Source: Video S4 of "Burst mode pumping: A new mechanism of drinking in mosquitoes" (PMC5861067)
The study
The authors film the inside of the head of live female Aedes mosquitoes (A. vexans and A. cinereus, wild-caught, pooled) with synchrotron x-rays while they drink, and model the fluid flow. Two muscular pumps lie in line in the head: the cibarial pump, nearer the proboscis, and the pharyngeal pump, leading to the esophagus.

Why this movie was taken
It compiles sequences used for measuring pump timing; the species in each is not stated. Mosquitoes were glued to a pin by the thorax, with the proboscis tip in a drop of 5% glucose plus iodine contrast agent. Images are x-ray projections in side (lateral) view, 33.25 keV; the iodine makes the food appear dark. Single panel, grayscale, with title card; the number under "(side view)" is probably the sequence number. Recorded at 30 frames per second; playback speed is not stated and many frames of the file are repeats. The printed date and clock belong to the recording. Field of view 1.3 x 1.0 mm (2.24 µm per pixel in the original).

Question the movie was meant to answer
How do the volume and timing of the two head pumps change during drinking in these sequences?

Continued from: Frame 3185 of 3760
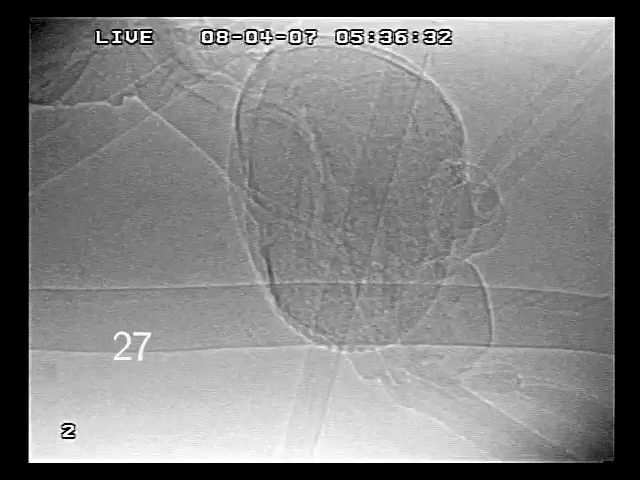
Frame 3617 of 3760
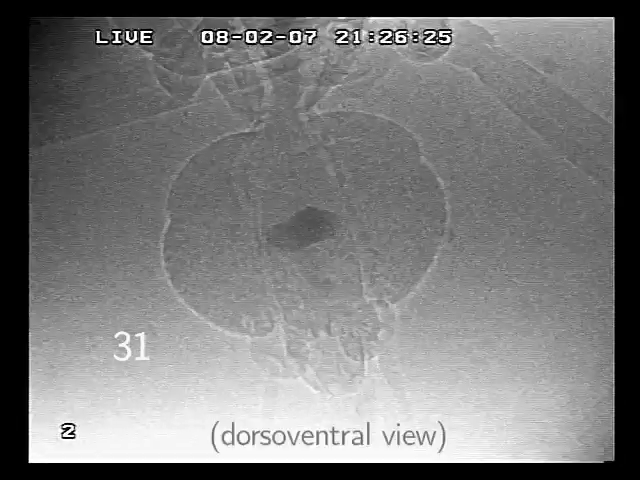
The mosquitoes in recordings 27 to 30 each make a large stroke. In recording 27, at 05:36:33, the front pump is dark first, the pharynx fills over about 0.2 s, and food is in the neck 0.1 s after the peak. Recording 28, at 05:38:42, does the same over about 0.3 s, recording 29 at 05:42:30-31, and recording 30 at 06:38:49, where the pharynx is still faintly dark as food enters the neck.

After the stroke in recording 28 she swallows air. A pale-edged channel opens from the mouthparts through the front pump to the pharynx, a pale bubble stretches along the neck by :43, rounds up and enlarges, and the channel fades by :47. The proboscis tip probably lost the drop, or gas came out of solution, and the pumps passed the gas to the foregut over about 4 s. Similar pale lines follow the stroke in recording 27.

Recording 31, on an earlier date, is dorsoventral: the eyes bulge to either side, with neck behind and mouthparts in front. A compact dark patch lies on the midline. It may be food held between the pumps or a dense object in the beam path; one view cannot tell.

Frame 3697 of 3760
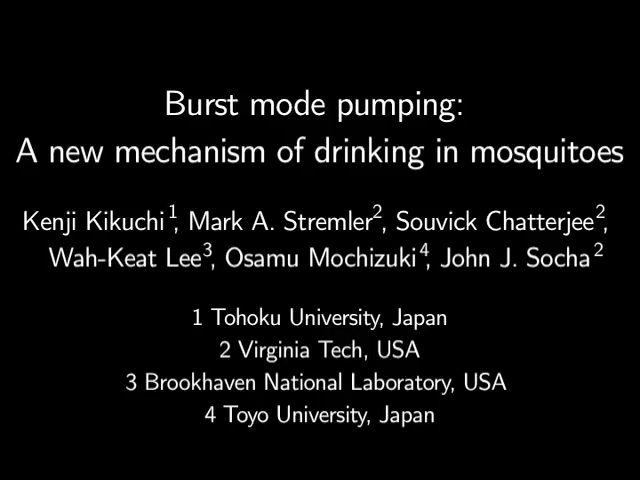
The mosquito in recording 31 completes a pharyngeal filling and emptying cycle, seen here along the head's midline. At 21:26:25 the rear of the head is pale. At :26 a broad, elongated dark lumen opens between the midline patch and the neck, and a fainter dark stripe appears ahead of the patch toward the mouthparts, probably the cibarial pump. The rear lumen deepens for about 0.3 s, then clears within 0.1-0.2 s, while the neck just behind the head darkens. The dilators probably pulled the pharyngeal wall open, then recoil drove the food into the esophagus. The bolus is longer than wide, about 0.15 by 0.09 mm, and stays on the midline, so the chamber expands symmetrically.

The midline patch keeps its size and darkness throughout, so it is not a beating chamber. Labelled food held in the passage between the pumps could explain it, as could a dense object on the head. The two pumps darken too close together here to tell which leads.

The closing card names "burst mode pumping". These isolated, large and fast strokes, repeated in every recording, fit that name.

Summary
Female mosquitoes drink with two muscular pumps in series. From insect anatomy generally, dilator muscles open each chamber, drawing liquid in, and elastic wall recoil expels it. The movie joins separate recordings, so its clock gaps are not swallowing intervals, and recording 22 repeats recording 3.

Every recording contains a burst: a large stroke in which the pharyngeal pump swells with labelled food and then empties. Filling takes about 0.2-0.4 s in most, and about 0.7-1 s in recordings 23 and 25. Emptying takes 0.1-0.2 s or less, and where the neck is in view food usually appears there at once. The cibarial pump fills at the same time or up to about 0.3 s earlier. In recordings 5, 9, 23 and 25 it still holds liquid when the pharynx empties, and a smaller second stroke follows. Air passed through the food path before the burst in recording 14 and after it in recording 28.

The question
The movie answers the timing well and volume only partly. The front pump leads or starts with the rear one, both overlap, and the rear one empties several times faster than it fills (frames 161 to 313, 321 to 433, 1329 to 1729, 2649 to 3033). Other Aedes and Anopheles also open the cibarial pump first [PMC4604556].

At its fullest the pharyngeal lumen is mostly about 0.15-0.25 mm long and 0.1-0.15 mm across in projection. Absolute volumes were not measured, since one view gives no depth. In another of the study's movies, probably of the animal in recordings 4 to 11, the pumps beat about twice a second with far weaker darkening, so a burst is a distinct, larger stroke. Timing is limited to steps of about 0.1 s, and burst intervals cannot be read from selected clips.

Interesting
In recordings 5, 9, 23 and 25 a small second stroke follows the burst by about 0.2-0.3 s (frames 441 to 969 and 2649 to 3033). It may clear liquid left in the front pump. I am fairly confident of the sequence, less of the cause. Full-rate tracking of both lumens, with muscle recordings, would test this.

In recordings 3, 19 and 21 the gas bubble near the neck slips back before the pharynx fills (frames 321 to 433 and 1737 to 2649). The foregut may open to receive the coming load, or earlier small strokes may push it. My confidence is moderate that it is mobile gas, low about why. Tracking bubbles against small strokes would separate these.

Bursts occur near episodes of air (frames 1329 to 1729 and 3185 to 3617). A burst might flush gas from the pumps, but in recording 14 the air had cleared first, and in 28 air followed. My confidence is low. Offering drops with and without injected bubbles, and counting bursts, would test this.

